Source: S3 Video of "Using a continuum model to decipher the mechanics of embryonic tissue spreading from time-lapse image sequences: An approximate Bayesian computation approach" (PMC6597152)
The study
The authors cut animal cap ectoderm from Xenopus laevis embryos at about stage 10, culture it on fibronectin, film it from above, and fit a 2D continuum mechanical model to tissue edge positions and internal deformation.

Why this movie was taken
It tests prediction. Test Explant B (initial area 0.44 mm²), not used for fitting, is simulated with the best-fit parameters of a similarly sized explant, #8 (0.45 mm²). Left: brightfield stereoscope images of the pigmented apical surface, no fluorescence; yellow dots are the measured edge, the dark red line is the simulated edge. Right: colour map (pale yellow 0 to black about 1.6) of the absolute difference between measured and simulated density ratios, each comparing a time point with 25 min later. Boundary error D and density ratio error P are printed below. Frames are 5 min apart, 0 to 570 min. Scale bar 500 µm. Objects outside the outline are not identified.

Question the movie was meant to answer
How does the explant's outline change over time, and how closely does the simulation follow its edge and density changes?

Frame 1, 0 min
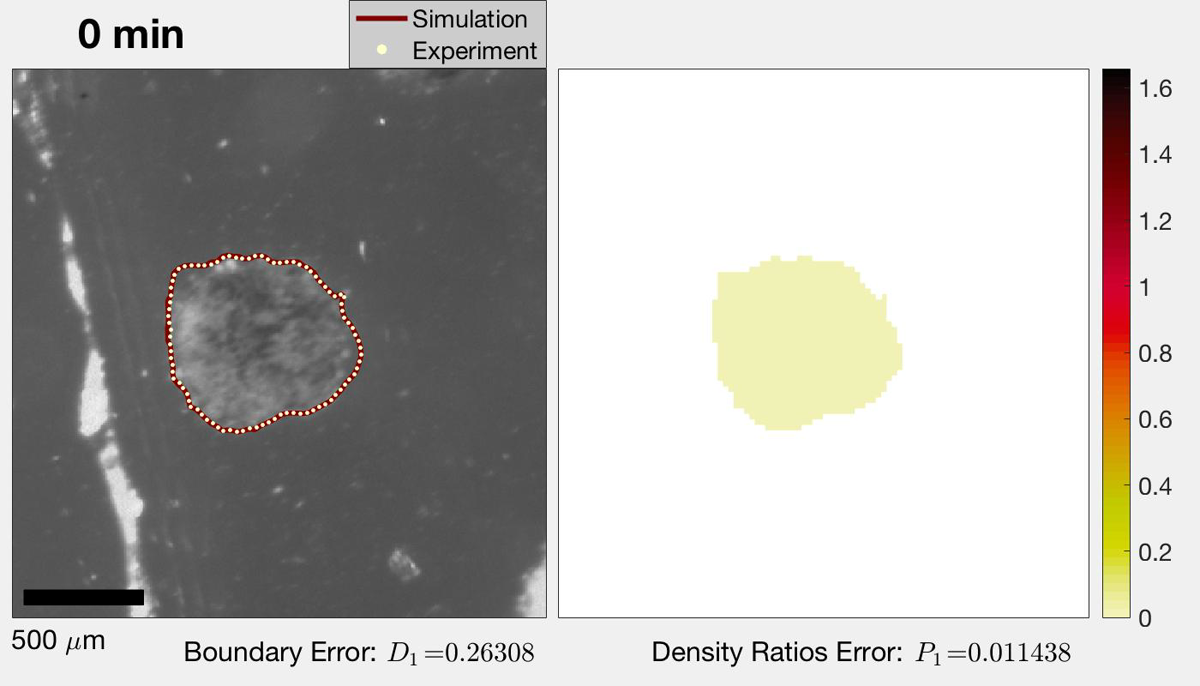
The explant is a piece of gastrula-stage ectoderm, a tissue that in the embryo thins and spreads over the surface during epiboly. Its superficial layer is a pigmented epithelium joined by tight and adherens junctions, and uneven pigment gives the mottled texture seen here. Beneath it, hidden in this view, lie looser deep cells. In other work these bind fibronectin through integrins, extend protrusions at the free margin and intercalate between one another, so the sheet gains area by thinning and rearranging more than by growing.

The experiment asks whether a 2D continuum balance of edge traction, tissue elasticity and substrate drag, with parameters from a similarly sized explant, can predict how this one spreads.

At 0 min the explant is compact, roughly 0.8 mm across, with a scalloped, slightly angular margin and a small spur that probably remain from cutting. No broad, thin fringe is visible, though fine lamellipodia would be hard to resolve. The simulated edge lies on the measured one because it starts from that outline, so this agreement is not yet a prediction. The uniformly near-zero density map (P about 0.011) does carry some information: measured and simulated deformation differ little over the first 25 min.

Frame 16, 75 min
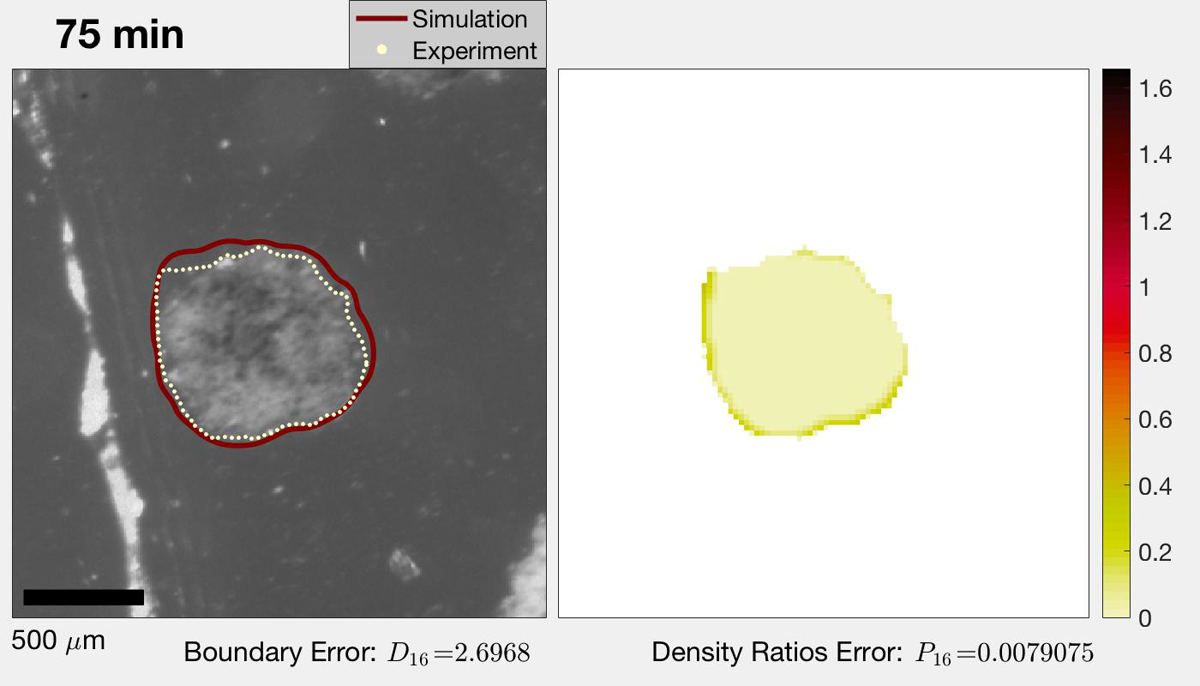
The explant has started to spread, but unevenly, gaining about a fifth in area. Its margin has advanced by roughly 40 to 60 µm on the side nearest the long bright object and along the margin opposite the flattened stretch of rim, most of all where that opposite margin turns away from the bright object. It has moved only about 15 µm around the former spur, and the flattened stretch has stalled or even drawn in slightly. Adhesion and traction have probably become effective at different times around the rim, for instance where deep cells already grip fibronectin, though a curled or poorly attached cut edge could also explain the lag. The pigment mottling stays coherent but pales against an unchanged background, consistent with cells stretching as a sheet and spreading their pigment.

The simulated tissue jumps ahead within 10 to 25 min, then advances evenly to about 60 µm while the gap levels off (D about 2.5 to 2.7), widest at the lagging edge. Its traction probably acts at once and all around, whereas real cells must first build adhesions. Density error stays low (P about 0.008) and is confined mostly to the advancing margins, where real deformation may differ or border tracking is least reliable.

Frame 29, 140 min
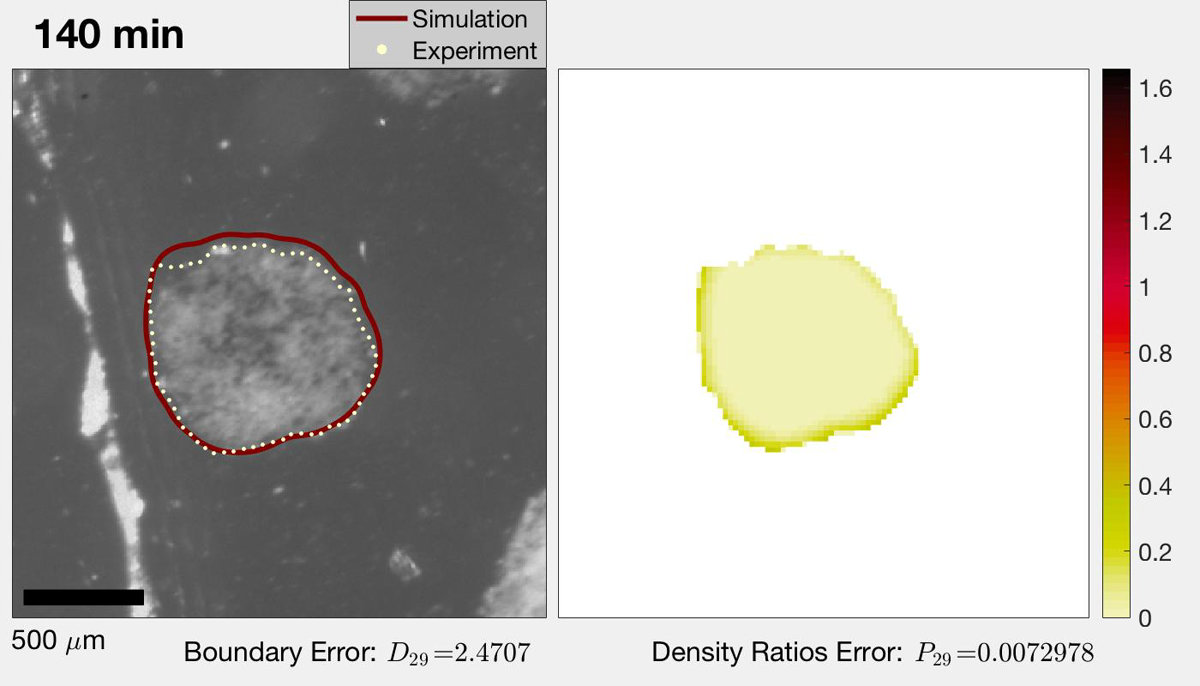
The ectoderm is now spreading faster, at about 0.5 µm/min along a radius, and the irregularities left from cutting are smoothing out. Over 65 min the margin opposite the flattened stretch advances about 40 to 55 µm, the side facing away from the long bright object about 25 to 35 µm, and the side facing that object about 25 to 35 µm. Cells on either side of the old spur catch up and absorb it, and the notch beside it fills in. The flattened stretch has begun to move too: the part carrying a bright clump advances about 30 to 50 µm and the end nearest the bright object about 20 µm, while the rim between the clump and the old spur gains only 10 to 15 µm. The lag is therefore local and shifting, which favours patchy adhesion or a partly curled edge over a tissue-wide delay. Marginal cells probably pull on fibronectin while tension through the junctions evens out the contour. The surface keeps paling and its mottling loses contrast, as stretching apical faces would produce.

The simulated edge moves only about 25 to 30 µm, so the real margin meets it on the fastest side, while the flattened stretch still lags by roughly 50 to 70 µm. D falls slightly and unevenly (2.70 to 2.47). Density error is low overall (P about 0.007), but its band along the advancing rim broadens inward, perhaps because marginal tissue thins faster than predicted; the map gives no sign.

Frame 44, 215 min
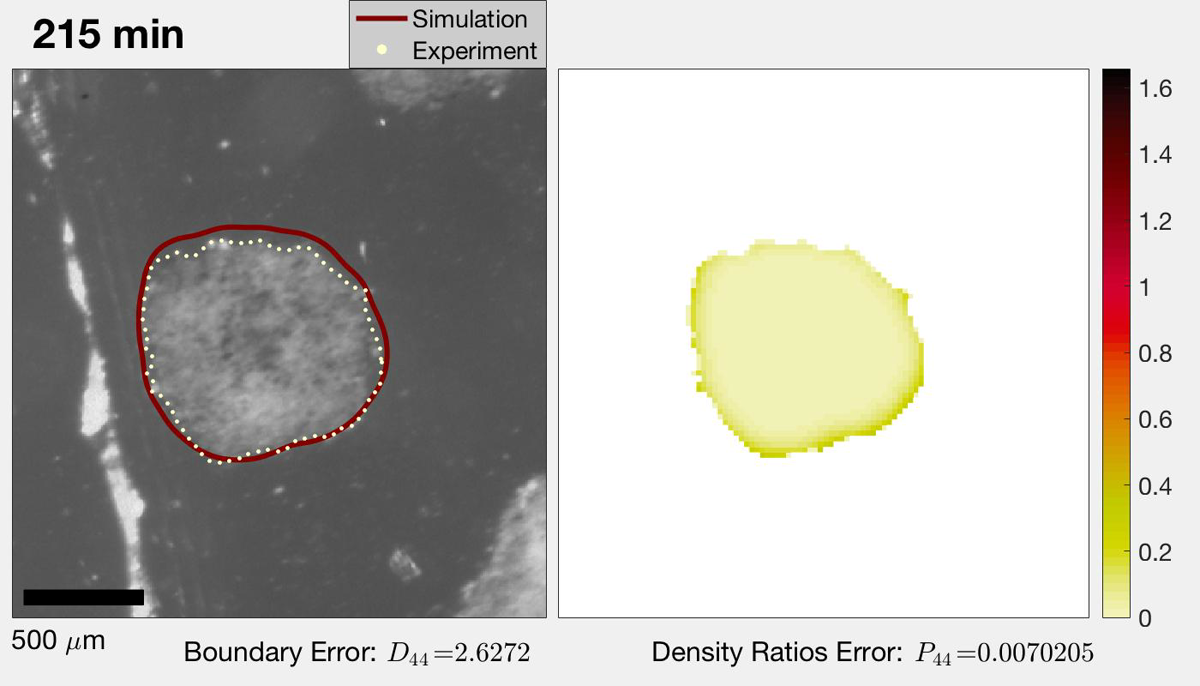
The ectoderm keeps spreading but slows to about 0.36 µm/min along a radius, gaining about an eighth in area, and the last stalled end of the flattened stretch is now joining in. There, the margin nearest the long bright object advances about 40 to 50 µm, while most of the rest of the stretch gains about 15 to 30 µm. Cells there have probably established grip or uncurled, so this looks like a local delay rather than a lasting failure to attach. The opposite margin gains about 25 to 35 µm, while one shoulder facing away from the bright object pushes out into a corner and a short stretch facing it hangs back. Pigment mottling stays coherent, consistent with a connected sheet under uneven traction, and the earlier paling of the surface levels off.

The simulated tissue expands almost evenly, by about 30 µm, and cannot reproduce these local differences. D falls to 2.32 at 185 min as laggards catch up, then climbs to 2.63 as other stretches fall behind. P barely changes (about 0.007), so errors in edge position do not show in the 25-min density changes, where the fit remains close.

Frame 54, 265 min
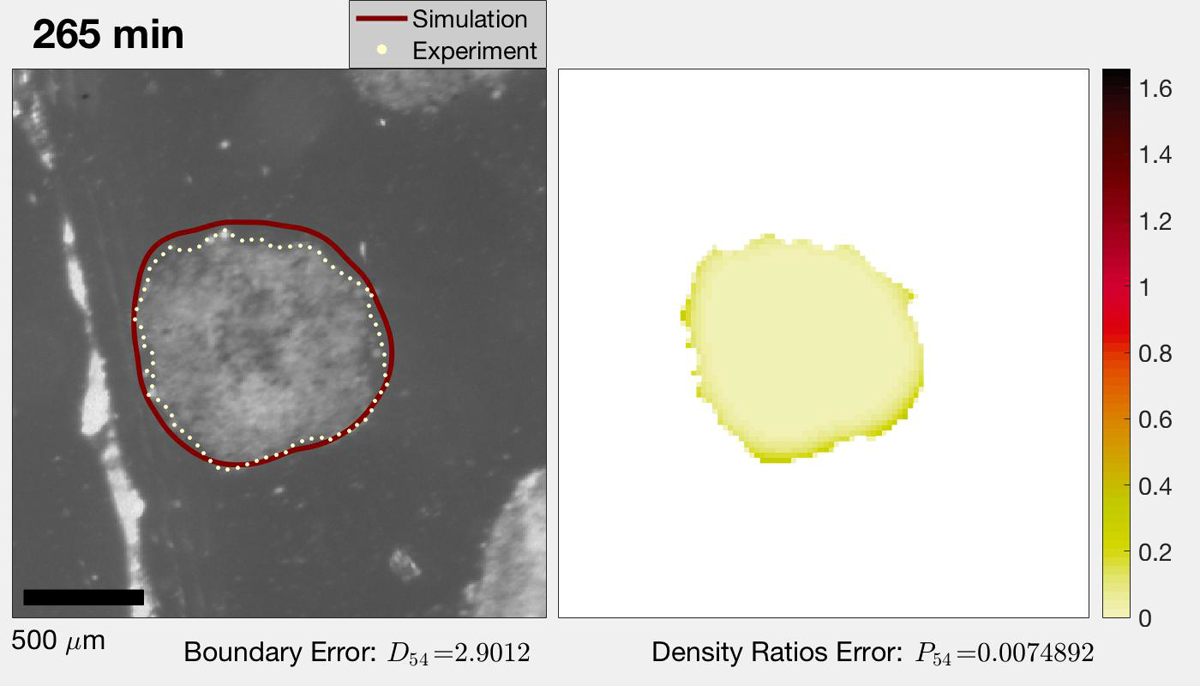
The ectoderm is still spreading, but only slowly and patchily: the rim advances by about 14 µm on average in 50 min, or roughly half the early speed, with local gains from none to 30 µm. The side that has led recently, opposite the old flattened stretch, gains about 30 µm and stays just ahead of the simulated edge at its foremost point. The flattened stretch, which had begun to join in, now gains little along much of its length. Facing the long bright object, a small bulge pushes out roughly 30 µm while the margin beside it stays put or dips inward, leaving a shallow hollow. Small groups of marginal cells probably differ in grip and protrusive force, with the anchored points holding the contour scalloped, though uneven cut-edge thickness could contribute.

The simulated tissue expands by a smooth 20 µm or so all round, so the gap widens at the laggards and D rises unevenly, from 2.63 to 2.90. P stays near 0.007, with mismatch largest at the leading rim and the bulge. The interior mottling keeps its pattern, and near the side facing away from the bright object it has stopped moving outward, so the slowing belongs to the sheet and not only to its traced edge.

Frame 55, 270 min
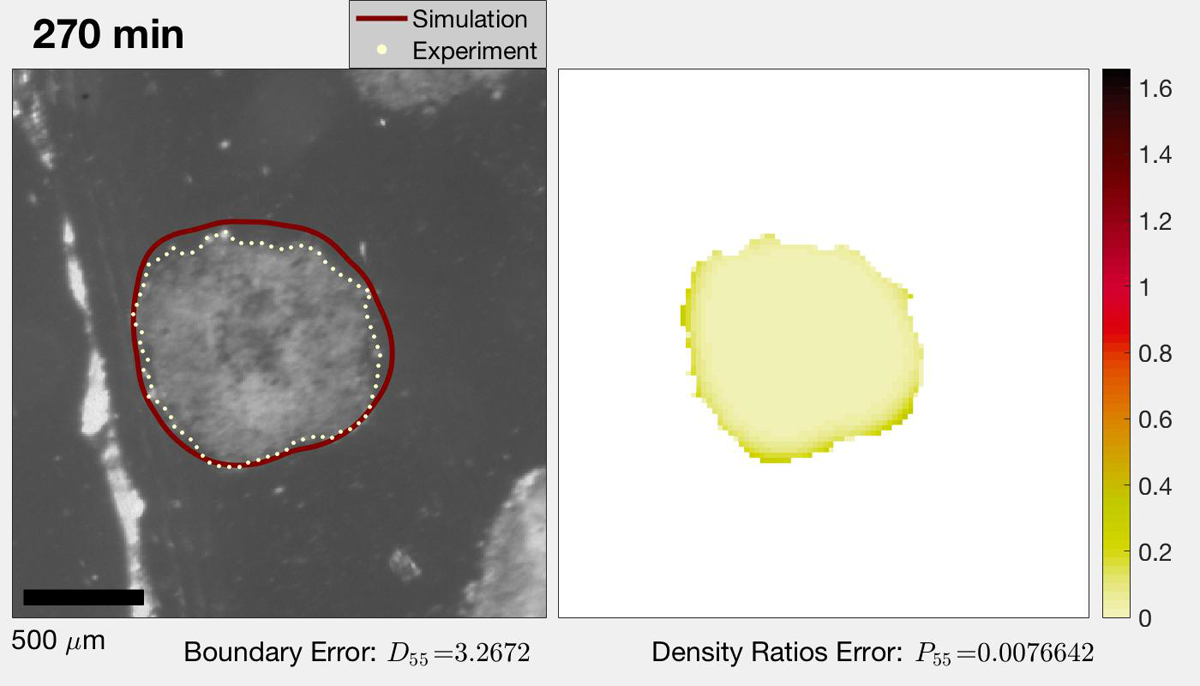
The ectoderm barely spreads over these 5 min, and the one marked change is an apparent loss of ground along the margin facing away from the long bright object. The measured edge there falls back by about 15 to 20 µm, and by 30 µm or more at its lower end, while the margin facing the bright object appears to step outward by about 10 µm.

I doubt the cell sheet truly contracted. The pigment mottling beside this margin and a small bright spot at the rim keep their positions, and a recoil this fast should drag connected cells inward. The empty background also dims by about 8% in this single frame, so the edge detection has probably switched between a faint outer fringe and the brighter tissue inside it. A thin protrusive margin losing its grip on fibronectin is possible, but not resolved here.

The simulated edge hardly moves, so this local shift explains most of the rise in D (2.90 to 3.27). P barely changes (0.0075 to 0.0077), which also argues against a large interior deformation.

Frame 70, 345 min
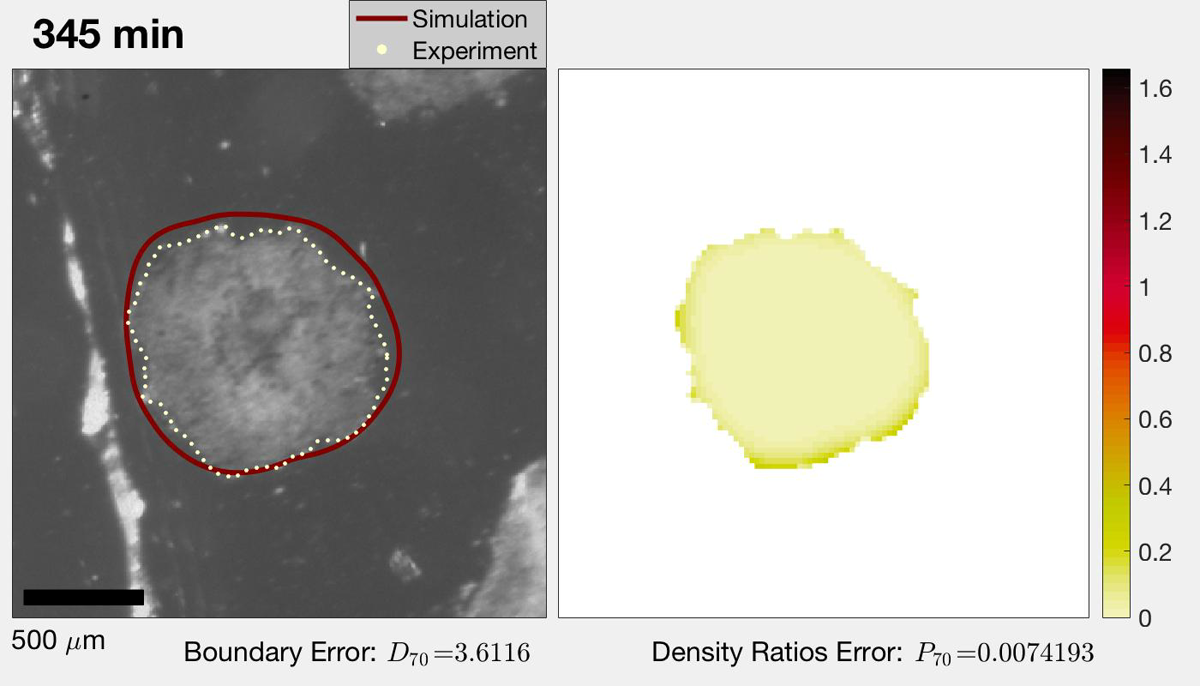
The ectoderm keeps spreading slowly and very unevenly, at about 0.33 µm/min along a radius over 75 min. The side opposite the flattened stretch still leads, at about 30 to 50 µm, and its foremost part stays at or just beyond the simulated edge. The margin that seemed to fall back at 270 min regains 10 to 35 µm, which only returns it to about where it was traced at 265 min. The mottling beside it stays put, so this side has stalled for more than an hour, with no sign of lasting contraction or detachment.

Part of the flattened stretch moves out by up to 50 to 60 µm, mostly between 310 and 330 min, while its neighbouring shoulder gains only about 10 µm. Marginal cells there may have gained grip on fibronectin, though a change in edge detection could exaggerate so local a step. Facing the long bright object the margin gains only about 5 to 15 µm and hollows persist, where neighbouring groups of cells probably still pull unequally.

The simulated tissue expands smoothly by about 30 µm. D climbs to 3.58, dips to 3.41 as the flattened stretch advances, then rises to 3.61 as the other laggards fall behind. P stays at 0.007 to 0.008 and the mottling coherent, so the interior still stretches gently, much as predicted.

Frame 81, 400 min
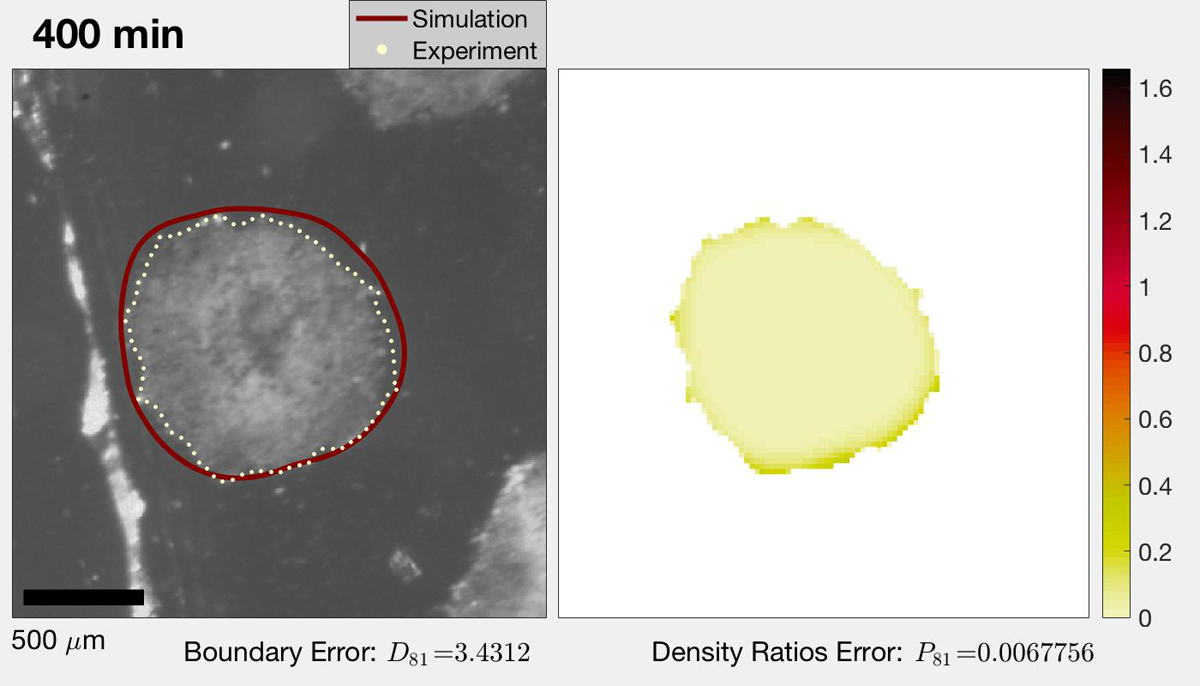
The ectoderm is picking up speed again, to about 0.45 µm/min along a radius, and much of the rim that lagged is now catching up, which supports delayed local grip over lasting failure to attach. The old flattened stretch moves out by about 40 to 50 µm. The hollow on its shoulder, on the side away from the long bright object, fills more slowly, by about 15 to 25 µm and mostly after 380 min, leaving a straighter contour. Marginal cells on the stretch probably have better hold on fibronectin, while neighbours pull the hollow outward through junctional tension; uncurling of a cut edge remains possible.

The margin facing away from the bright object gains about 30 µm and the former leading side about 15 to 35 µm. The side facing the bright object gains only 5 to 15 µm and keeps its shallow hollow.

The simulated tissue expands evenly by 20 to 25 µm, so the laggards on the flattened stretch outpace it and D falls from 3.61 to 3.43, mostly by 355 min. P drops from 0.0074 to 0.0068, with residual mismatch along the rim. The mottling stays coherent, consistent with gentle sheet-like stretching.

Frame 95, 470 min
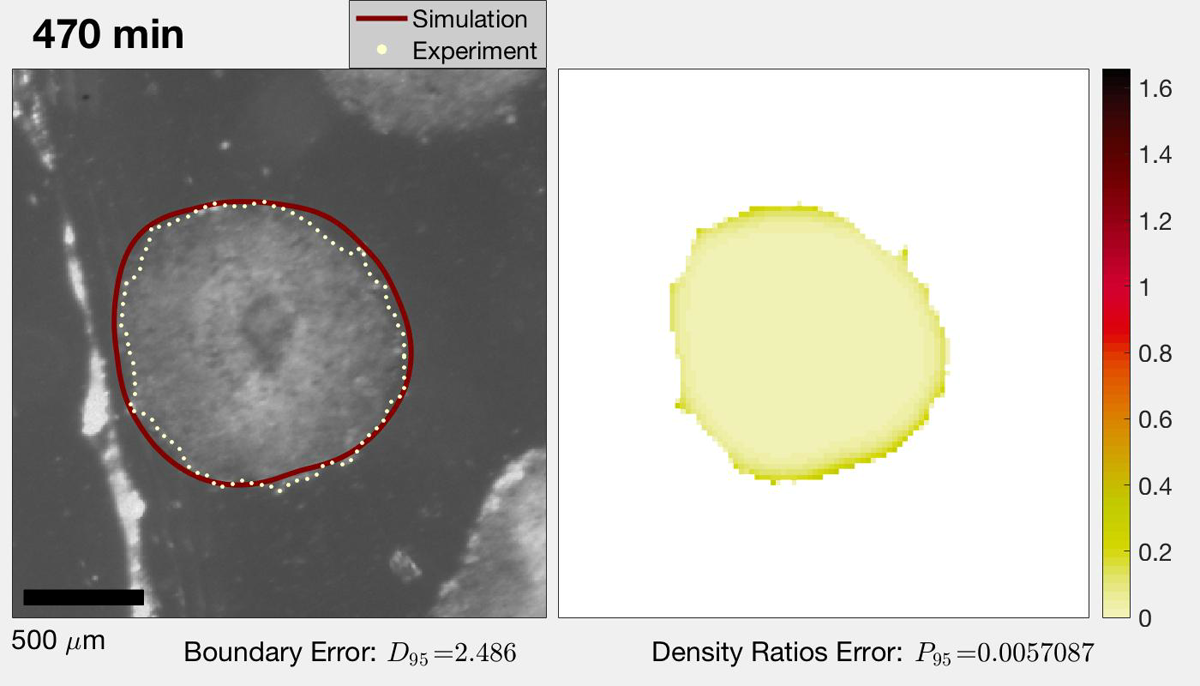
The ectoderm is now spreading at about 0.65 µm/min along a radius, faster than at any earlier stage, and the explant becomes rounder. The old flattened stretch and its shoulder facing away from the long bright object advance about 45 to 60 µm, fairly steadily. Opposite them, the margin beside the former leading point moves out by 50 to 60 µm, filling a shallow concavity and passing the simulated edge, while the leading point itself gains only about 20 µm. The margin facing away gains about 30 to 50 µm, and the side facing the bright object 25 to 45 µm, shallowing its hollow. Such broad movement again favours delayed grip on fibronectin, probably helped by junctional tension from neighbouring cells. A small point on the leading side and a spike on the shoulder mostly reflect edge tracking catching stationary specks just ahead of the tissue.

The simulated tissue expands evenly by 25 to 30 µm, so D falls from 3.43 to 2.49 as the real laggards catch up with it; one abrupt step, from 3.47 to 3.14 at 410 min, comes partly from the shoulder spike. P drops to about 0.0057, with mismatch still at the rim. A central dark patch sharpens into a ring about a paler core, perhaps pigment gathering through local apical constriction, though a thickness difference could also explain it.

